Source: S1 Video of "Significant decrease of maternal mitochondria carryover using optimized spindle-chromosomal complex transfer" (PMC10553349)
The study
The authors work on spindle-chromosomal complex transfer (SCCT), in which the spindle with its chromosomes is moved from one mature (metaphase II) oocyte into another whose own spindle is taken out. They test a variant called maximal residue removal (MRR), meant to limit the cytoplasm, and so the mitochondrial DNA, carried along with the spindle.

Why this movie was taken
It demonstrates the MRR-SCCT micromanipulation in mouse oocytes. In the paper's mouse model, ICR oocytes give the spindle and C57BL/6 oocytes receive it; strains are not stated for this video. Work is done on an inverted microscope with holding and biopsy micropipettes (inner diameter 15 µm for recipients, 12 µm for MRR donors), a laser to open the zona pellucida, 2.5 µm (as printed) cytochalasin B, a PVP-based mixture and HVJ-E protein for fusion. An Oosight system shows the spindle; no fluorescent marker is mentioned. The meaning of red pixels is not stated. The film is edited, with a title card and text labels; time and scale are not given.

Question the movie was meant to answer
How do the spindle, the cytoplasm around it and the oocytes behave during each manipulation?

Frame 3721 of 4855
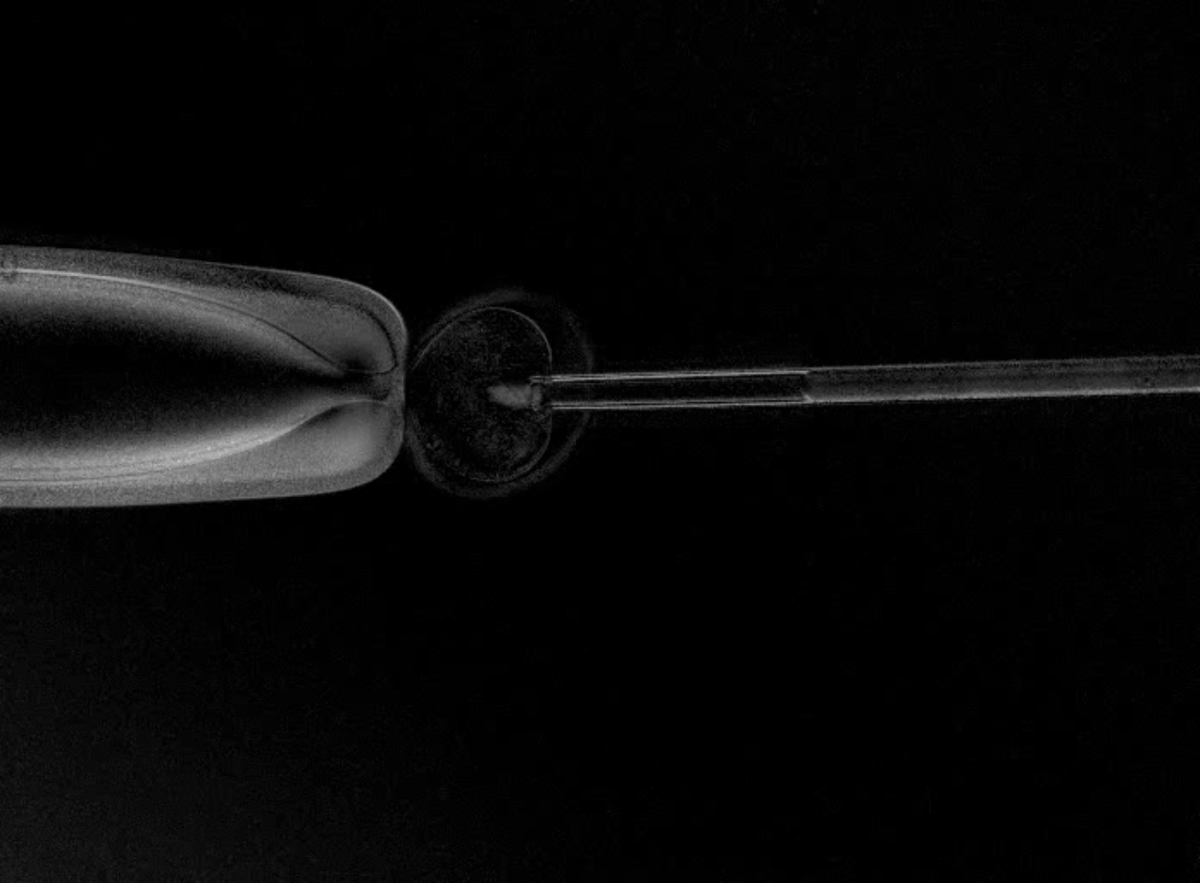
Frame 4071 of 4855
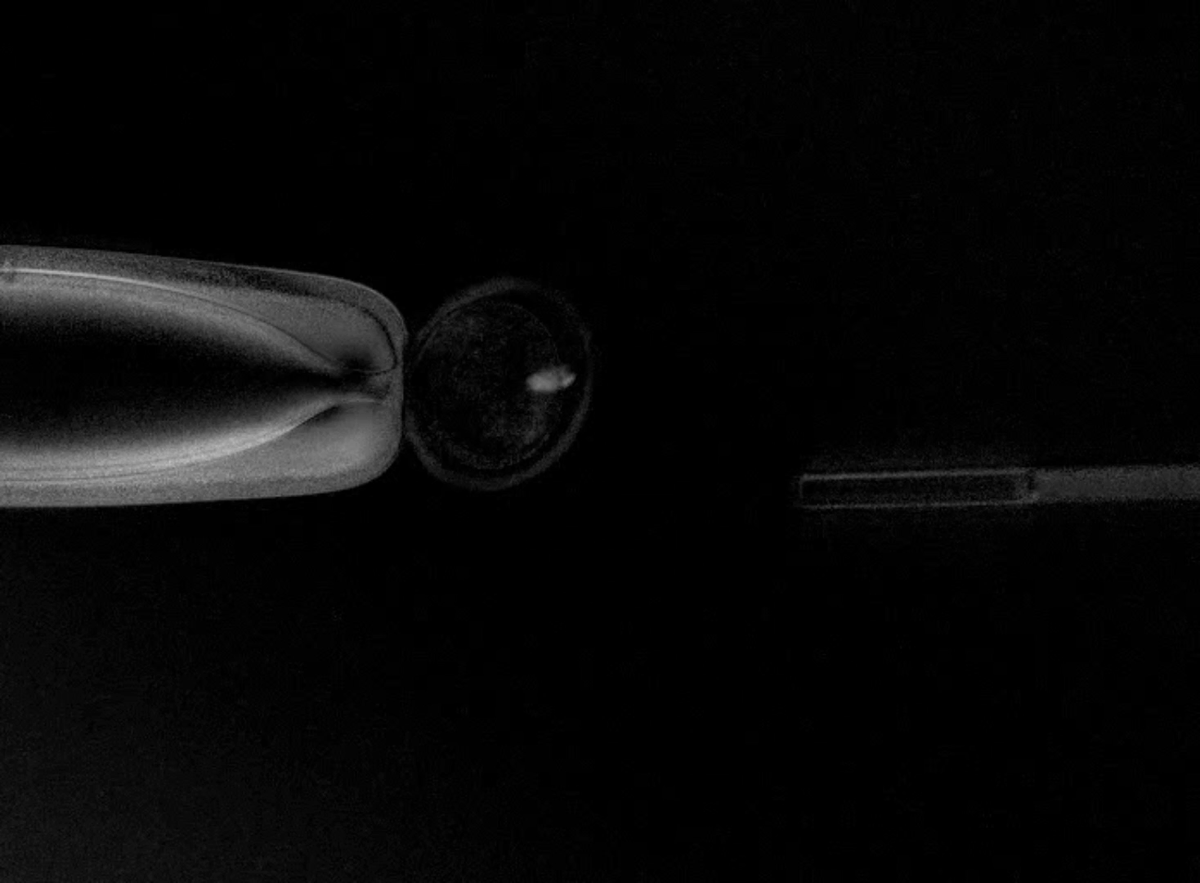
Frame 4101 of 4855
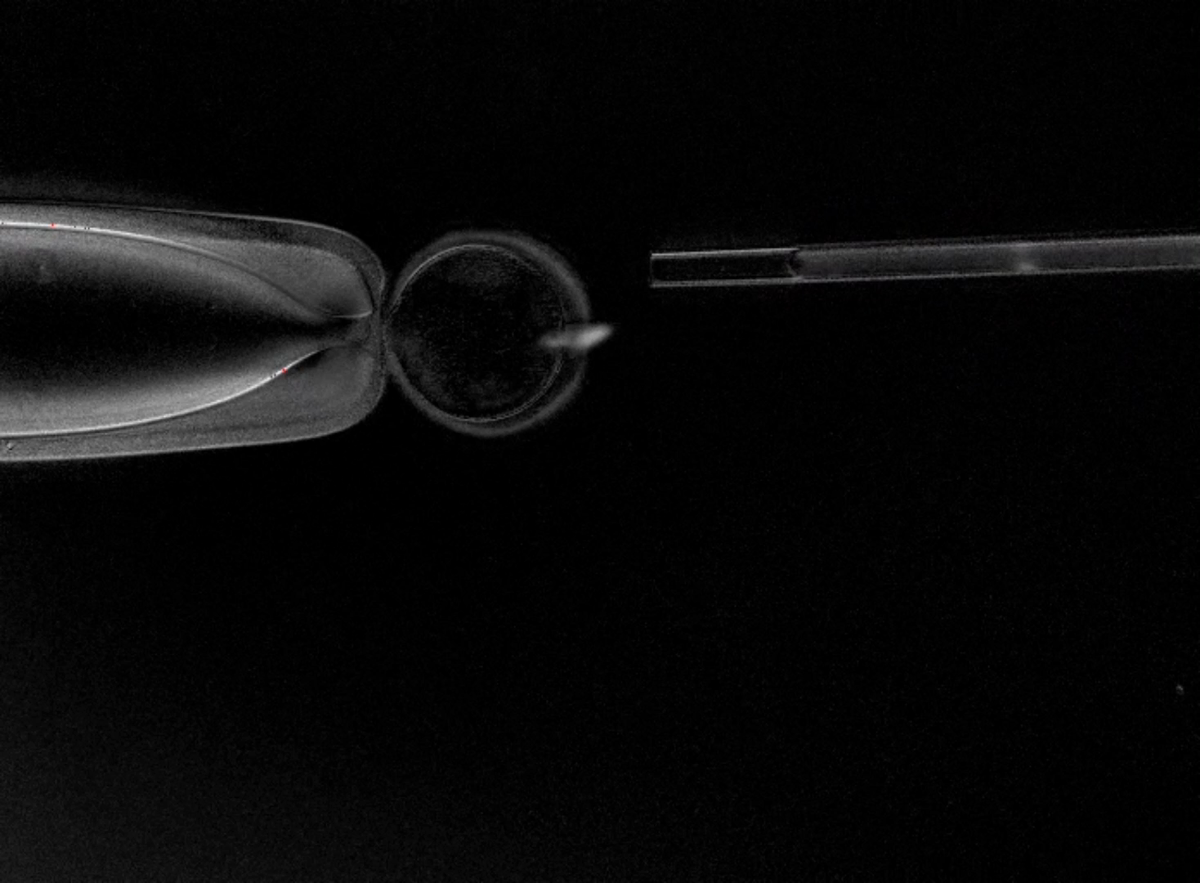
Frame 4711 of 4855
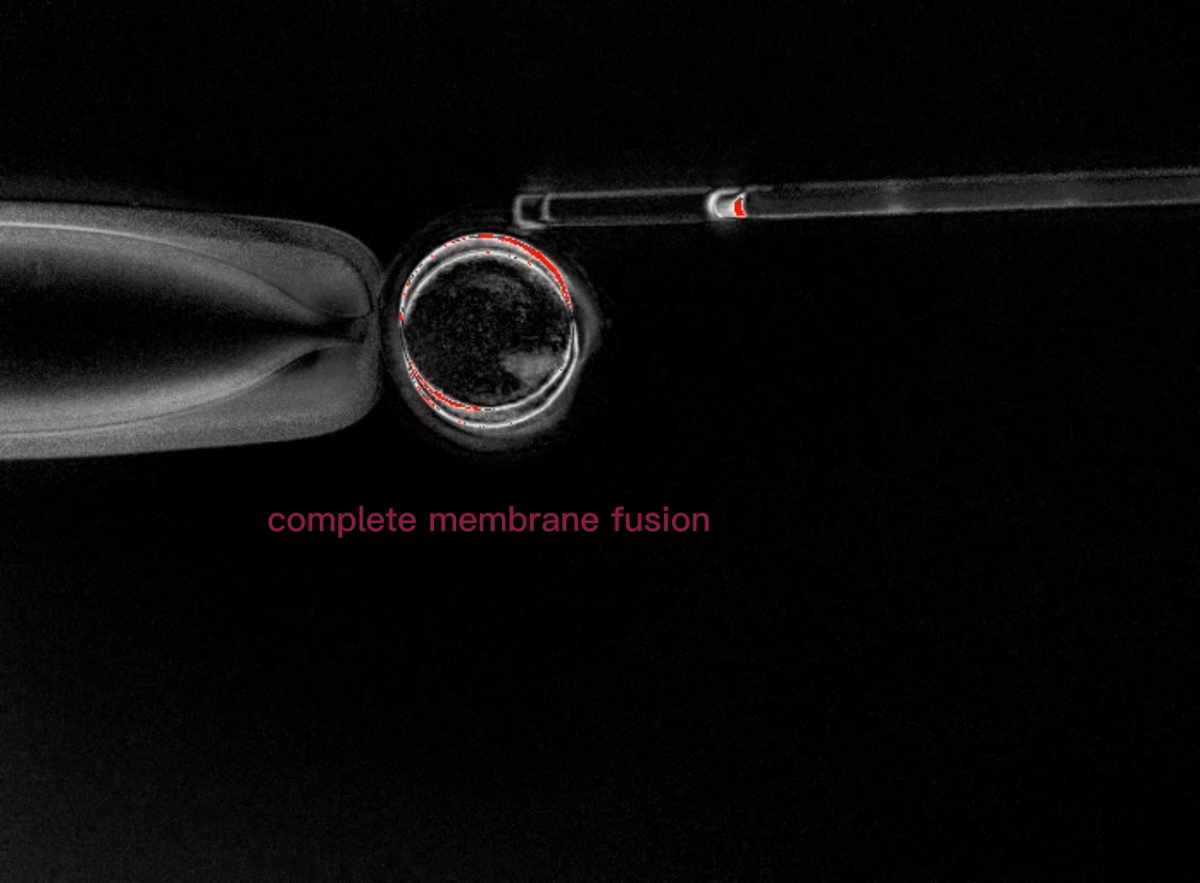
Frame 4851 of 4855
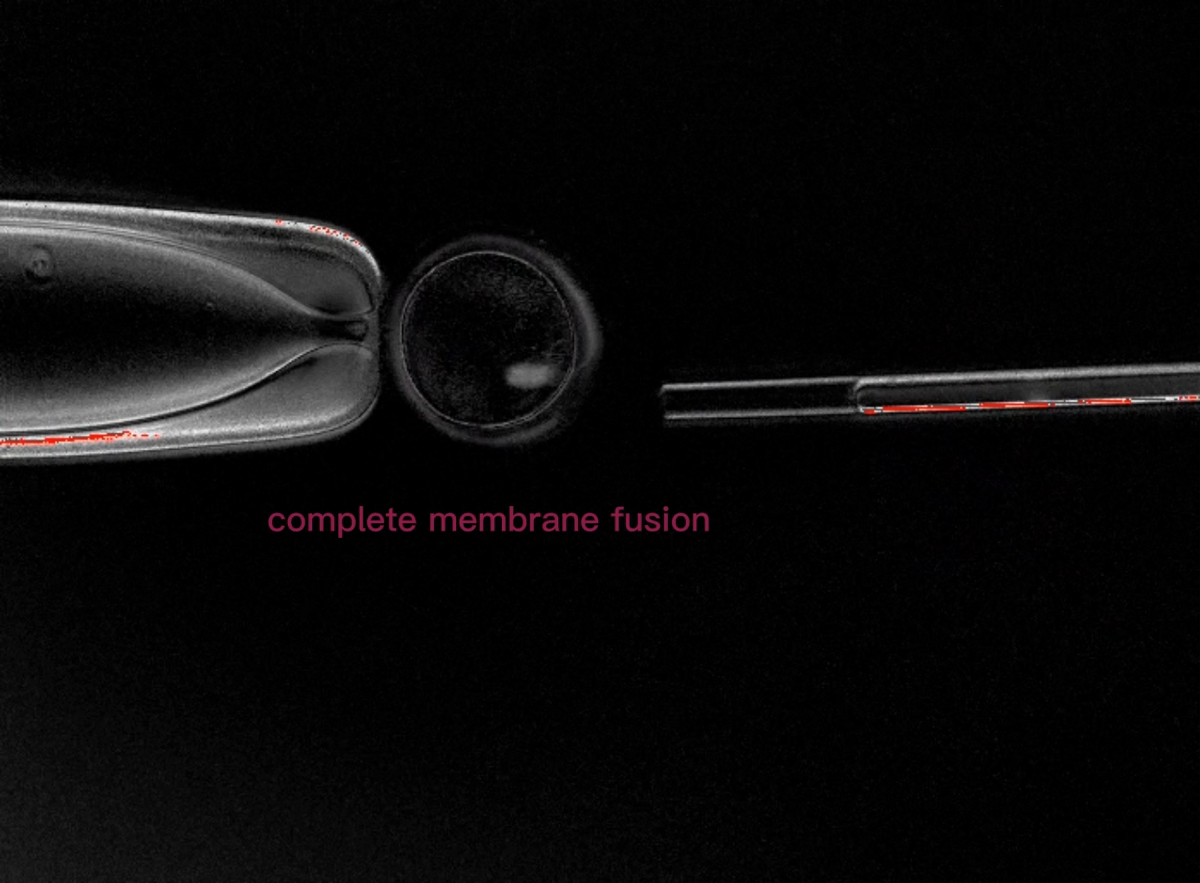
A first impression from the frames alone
The spindle enters the recipient lengthwise, tilting and becoming shorter and plumper, with no pipette pushing. Seen: a long birefringent body, partly outside the zona, moves inward by about one spindle length over a series of clips and ends as a shorter, plumper oval inside the cell outline. The pipette stands clear throughout. Known: HVJ-E can merge apposed membranes, and fusion alone opens a pore but need not carry a stiff spindle a full length inward. Inference: membrane tension in the small karyoplast, squeezing by the zona, or pulling by the ooplasm drives entry after the pore opens. The shape change suggests release of a squeeze on the spindle. Fusion from one end would make the pore widen around a spindle pole, an unusual geometry for cell fusion.

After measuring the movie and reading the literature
Transferred spindle slides into the egg without pushing
In the one mouse egg filmed, a transplanted chromosome-carrying spindle slid end-first through the egg's shell and membrane with no pipette touching it in any frame examined, swung round, and looked shorter and wider once inside.

This rests on one entry in one egg. The cause of the movement and the moment of fusion cannot be tested here: the film has no dyes, time stamps or depth.

What is seen is firm. In frames 4096-4609 a long birefringent body starts with its outer half beyond the zona and ends wholly inside the egg. The film is cut into short clips, so this is a sequence of positions. All seven later clips match the first in interior texture, 0.80-0.93 against mirrored controls of 0.19 or less. The pipette stands within 2 px of one place, clear of the spindle, in every kept frame until entry is over. The centre moves about 47 px, some 0.6 of the starting length, and the axis turns from 10 to 34 degrees.

The change of shape is real in projection but mixed in meaning. From clip 4258 to 4510, length falls from 75.5 to 64 px as mean width rises from 13.8 to 17.2, and the leading third widens first. That suits a spindle relaxing as it leaves a tight neck. The last step goes the other way: length falls to 52 with no widening, and width squared times length drops 15%. Tilt in depth or loss of a bright tail could explain it. When the egg was later turned, the spindle still measured 53 px and was wider, which speaks against tilt alone. A second method found weaker widening.

The simplest cause is ordinary: a small cell fuses with a large one and its contents are carried in as the membranes merge. This is inference. Zona squeeze alone is unlikely, since movement continues when nearly all the spindle is inside the zona edge. Pull by the ooplasm and closing of a deep fold are not excluded. In the preceding clip a spindle, already 48-50 px long, drifted slightly outward with the pipette withdrawn. It may be another egg; if it is the same, short length does not depend on final entry.

The source paper reports pressing, fusion and success rates with before/after pictures. The nearest paper I opened, on second polar body transfer, already describes virus-assisted fusion with the nucleus lying deeper, attributed to ooplasm traction. What is left as new is the end-first course of a whole spindle, in one egg. A time-stamped three-dimensional recording of several eggs with membrane and cytoplasm dyes would decide the cause.

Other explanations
1. Deep membrane fold closing, not fusion (about 0.12). For: no dye; oolemma beside the spindle unresolved. Against: smooth closed outline at the end; spindle stays inside afterwards.
2. Off-film pipette push between clips (about 0.07). For: cuts of unknown length; kept frames only. Against: tip returns to within 2 px in all kept frames; holder and zona shift at most about 2-4 px, in two clips.
3. Different eggs spliced within the run (under 0.02). Against: 7 of 7 clips 0.80-0.93, mirrors 0.19 or less. Across the cut 4087/4096 identity is open (0.42 against mirror 0.33).
4. Shortening partly from tilt in depth (about 0.35 for a large share, mostly the last step). For: no widening in the last step, index falls 15%, in-plane turn occurs, peak retardance falls. Against: widening earlier; length still 53 px after the egg was turned, though with unknown depth angle.
5. Long body is spindle plus bright tail or zona overlap (about 0.3 for a share). For: two unequal lobes, brightest at the zona; outer part vanishes in the last step. Against: spindles in the pipette measure 61-82 px, by a single-frame threshold.
6. Active traction by egg cytoskeleton (about 0.15). Not tested; cytochalasin B was used in preparation.

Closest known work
PMC10167372 (opened, passages), nearest: second polar body fused to a mouse egg with inactivated Sendai virus; 'traction of the ooplasm on the PB2 cytoplasm during fusion' leaves mitochondria near the fusion point and the nucleus deeper. Same: small donor, same type of fusogen, contents drawn in. Differs: a nucleus; no end-first entry, turning or shape in the passages read. Left as new: the course of a whole spindle's entry, in one egg.
PMC5769642 (opened, passages): HVJ-E fusion through a microtunnel, strictured bridge, slow mitochondrial passage. Differs: cultured cells, no spindle.
PMC10553349 (source, opened): end points only.
PMC9235856 and PMC10348741 (not opened; search-result openings): mammalian spindle mechanics, other cells and other manipulations.

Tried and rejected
Dropped: a 48-75-52 px stretch-and-recover story across the cut at 4096, because the egg could not be matched. Dropped: integrated retardance as a conserved quantity (100k, 68k, then 90k; zona overlap). Dropped from the first version: 'no loss' of width-squared times length, and shape recovery as the cause of the last shortening; the per-frame measurement shows a 15% fall there and no widening. Also dropped: 'the trailing half narrows'; the outer third stays near 13 px, then 14-15. Threshold ellipse widths were unusable where noise joined zona to spindle. Pipette threshold for scale failed in a check and was remeasured in a check. A strict waist at the zona was not found early on.

